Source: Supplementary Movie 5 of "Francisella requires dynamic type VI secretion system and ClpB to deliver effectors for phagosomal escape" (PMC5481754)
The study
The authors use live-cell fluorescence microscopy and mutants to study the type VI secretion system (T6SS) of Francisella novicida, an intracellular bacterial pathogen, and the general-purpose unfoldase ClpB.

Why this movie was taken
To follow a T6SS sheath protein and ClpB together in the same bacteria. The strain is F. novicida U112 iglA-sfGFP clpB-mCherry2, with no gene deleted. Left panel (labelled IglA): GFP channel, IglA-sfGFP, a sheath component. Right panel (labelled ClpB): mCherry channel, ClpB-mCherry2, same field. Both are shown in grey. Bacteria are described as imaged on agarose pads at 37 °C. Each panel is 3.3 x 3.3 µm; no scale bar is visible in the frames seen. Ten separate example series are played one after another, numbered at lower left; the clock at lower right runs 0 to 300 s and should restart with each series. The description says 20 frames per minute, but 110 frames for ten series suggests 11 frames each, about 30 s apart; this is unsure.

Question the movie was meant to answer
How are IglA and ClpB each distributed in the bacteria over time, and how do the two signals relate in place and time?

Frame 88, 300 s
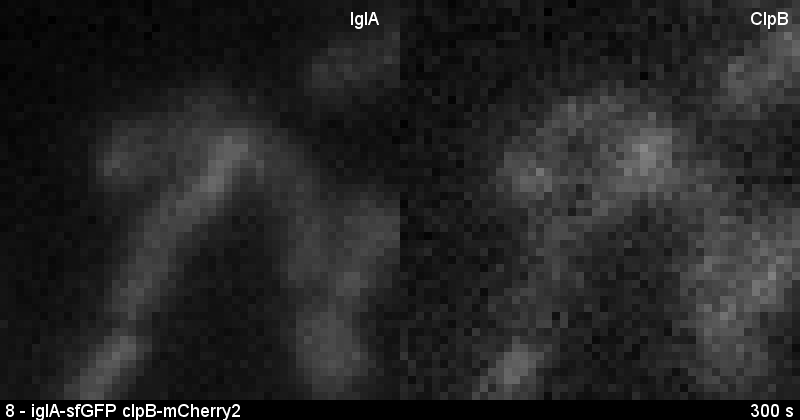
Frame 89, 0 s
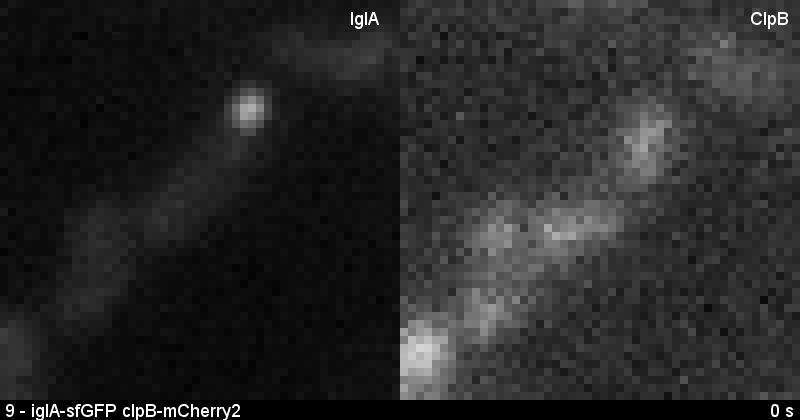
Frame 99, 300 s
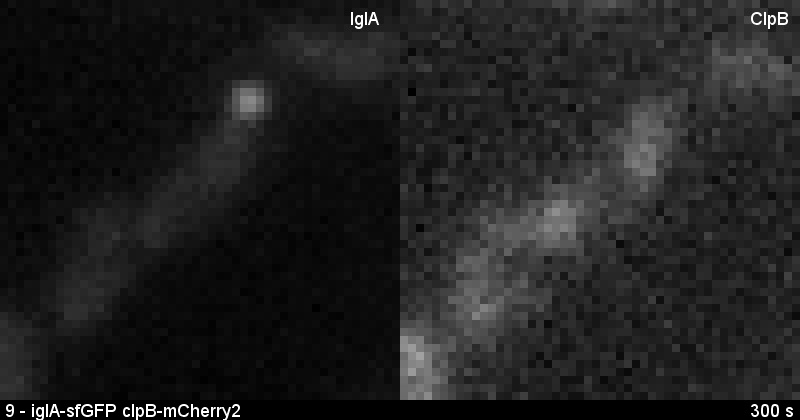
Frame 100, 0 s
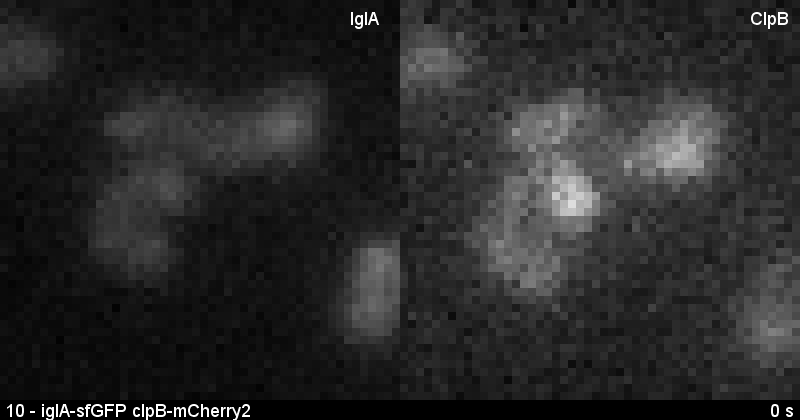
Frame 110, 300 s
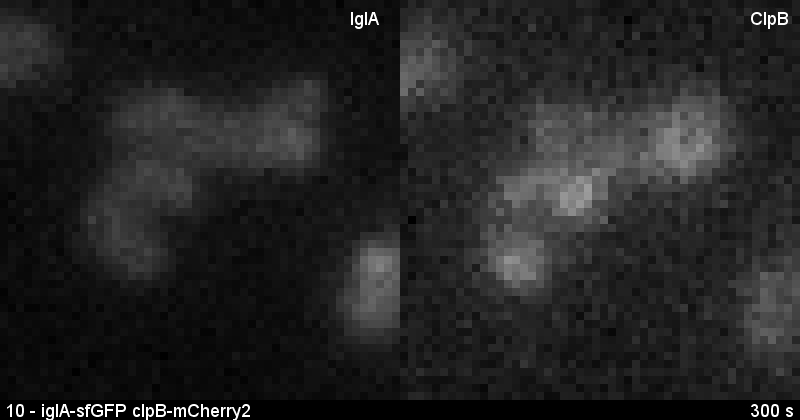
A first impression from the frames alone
A sheath-free ClpB patch empties while ClpB is on the sheath and refills afterwards. Seen: the junction-end ClpB patch is distinct at 90 s, barely visible at 180 s when ClpB is intense on the sheath, and distinct again at 300 s when the sheath is gone. In series 2 the outer patch weakens at 120 s and is back by 210 s. In series 9 the patch in the cell's other half is present at 0 and 60 s, faint at 150 s and present again by 240-300 s. The cell body also dims during loading. Inference: the patches are a quickly exchanging reserve rather than fixed aggregates, and one sheath can occupy much of a cell's ClpB. This could briefly reduce protein rescue. The recovery argues against simple bleaching.

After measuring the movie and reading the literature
ClpB leaves the cell body for spent sheaths
In 10 of 12 Francisella bacteria that fired a secretion sheath in this movie, the ClpB signal dimmed elsewhere in the cell, in most cases including a bright patch away from the sheath, while ClpB gathered on the spent sheath; where it could be followed, the patch brightened again afterwards, usually not fully.

Francisella uses ClpB, a general protein-rescue machine, to take apart its spent type VI secretion sheath. The first reader saw a ClpB patch away from the sheath fade while ClpB was on the sheath, then return.

Three things could not be tested: whether the same molecules move, whether patches are just nucleoid-free cytoplasm, and whether protein rescue suffers. They need photoconversion, a DNA marker and a rescue assay. The sheath-deficient strain could not be quantified because its colours do not separate.

The fading is real. The patch falls from 110 to 52 in series 10, 98 to 30 in series 2 and 83 to 37 in series 9, then rises to 85, 89 and about 64. Across the movie, 10 of 12 firing cells lose ClpB off the sheath as it gathers there; the sheath area's share rises from a median of about 0.28 to 0.55. Patches fall to 0.73 or less in 8 of 9 spots, against 2 of 37 in other cells (a few spots counted twice). There is no delay at 30 s sampling. In the GFP-free strain of Movie 3, 8 of the 9 strongest spots came with dimming elsewhere, and two viewed cells empty and refill; the sheath there is unseen.

Several measurements limit this. Series 8 goes the other way and one series 1 cell barely responds. The cell total rose 18-37% in 5 of 11 cells, so the books do not balance exactly. Strong and weak Movie 3 events gave the same median dimming. Patches also flicker on their own: series 10 dipped before loading, and series 2 is low again at 300 s. Recovery was full in only 1 of 4 cells with low-sheath frames on both sides.

The best reading is a limited, mobile ClpB pool that gathers on a contracted sheath and spreads out again. Transfer from patch to sheath is inferred. A special reserve is weakly supported: patches fall more than the remaining cytoplasm in 8 of 9 cells, but against distant cytoplasm in 7 of 9, p = 0.055. Fixed aggregates are unlikely, since patch contrast vanishes in all three named cells.

The source paper already says ClpB cycles between uniform and spotted and marks contracted sheaths. I found no count or measurement of loss elsewhere. Yeast Hsp104 drained by aggregates is a known parallel, with a proven cost that has no counterpart here. What is left as new is the counted off-sheath and patch loss in these selected F. novicida cells: a new case of a known kind.

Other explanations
1. Bleaching: fitted 1.4-2.1% per frame; cannot give a 40-50% dip and rise. About 2%.
2. Focus or drift: neighbours' spots stay at 0.97 in the same frames. But the rising totals in 5 of 11 cells show some focus, aperture or neighbour-light effect on amounts. About 5% as main cause.
3. Display rescaling: background declines smoothly within each series. About 1%.
4. GFP bleed-through: series 10 patch GFP is lowest (11) at 90 s, when patch ClpB is 110, and rises as ClpB falls. GFP-free cells behave alike. About 2%.
5. Spontaneous patch wandering: real and common (17% variation; series 10 pre-loading dip; series 2 at 300 s). It contributes to single traces but does not explain 8 of 9 against 2 of 37. About 7% as the whole story.
6. Patch belongs to an adjoining cell: possible at the series 10 junction; the upper cells correlate only -0.33 and 0.09 with the sheath. In series 9, however, the neighbouring lower cell also gave -0.74 before filtering for bleaching trends was refined, and its spot fell to 0.73, so spill or overlap there is not excluded.
7. Fixed aggregates: disfavoured; patch/rest contrast 1.8 to 1.0, 1.6 to 0.8, 1.7 to 1.0 in 3 of 3 named cells.
8. Nucleoid-free cytoplasm where large ClpB collects: not excluded.

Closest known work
Nearest: PMC5481754 (source, opened): same movie; the diffuse-to-spot cycle is theirs. Left as new: counts of off-sheath loss (10 of 12 cells) and of patch loss (8 of 9 spots), with neighbour control.
PMC3554615 (opened): yeast Hsp104, the ClpB homologue, drawn out of the cytoplasm (to about 33%) by Pin4C aggregates, with a functional cost. Same principle; differs in being forced by 16 h overexpression, lasting, and unrelated to secretion. The functional cost has no counterpart here.
PMC6394029 (opened): polar ClpV-5 foci in Burkholderia persist without the T6SS-5 apparatus; cites diffuse ClpV in T6SS mutants of other species. No exchange between foci and sheath in the passages read.
PMC7182274 (opened): separates ClpB's heat-shock and T6SS roles by mutation; no ClpB titration in the passages read.
PMC8100447 (opened): only reference-list text returned.
PMC6063899 (abstract only): clpB mutants defective in secretion and heat survival.
Searches found no paper measuring ClpB or ClpV loss elsewhere during sheath disassembly; key ClpV papers may lie outside the open set.

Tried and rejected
- Brightest off-sheath 3x3 block: -0.76 to +0.63, no consistent sign; it may catch noise or sheath spill, but it does not support patch emptying.
- Patch-specific loss against distant cytoplasm: p = 0.055.
- Constant cell total: fails in 5 of 11 cells.
- Dose effect in Movie 3: none, 0.94 against 0.93.
- Merged Movie 3 colours: mCherry, GFP and phase cannot be separated, so the GFP-tagged strain and the delta-pdpB control were not quantified.
- Pattern persistence in clpB-mCherry2: 0.64-0.67 at 30 s, 0.50-0.56 at 300 s; dominated by cell outlines, and it does not show fast patch turnover.
- Movie 6 event tracing: bacteria move.
Limits: hand-drawn cells, some hand-placed patches, baseline frames picked by low sheath signal, 30 s sampling, compressed 8-bit video, ten author-chosen examples.

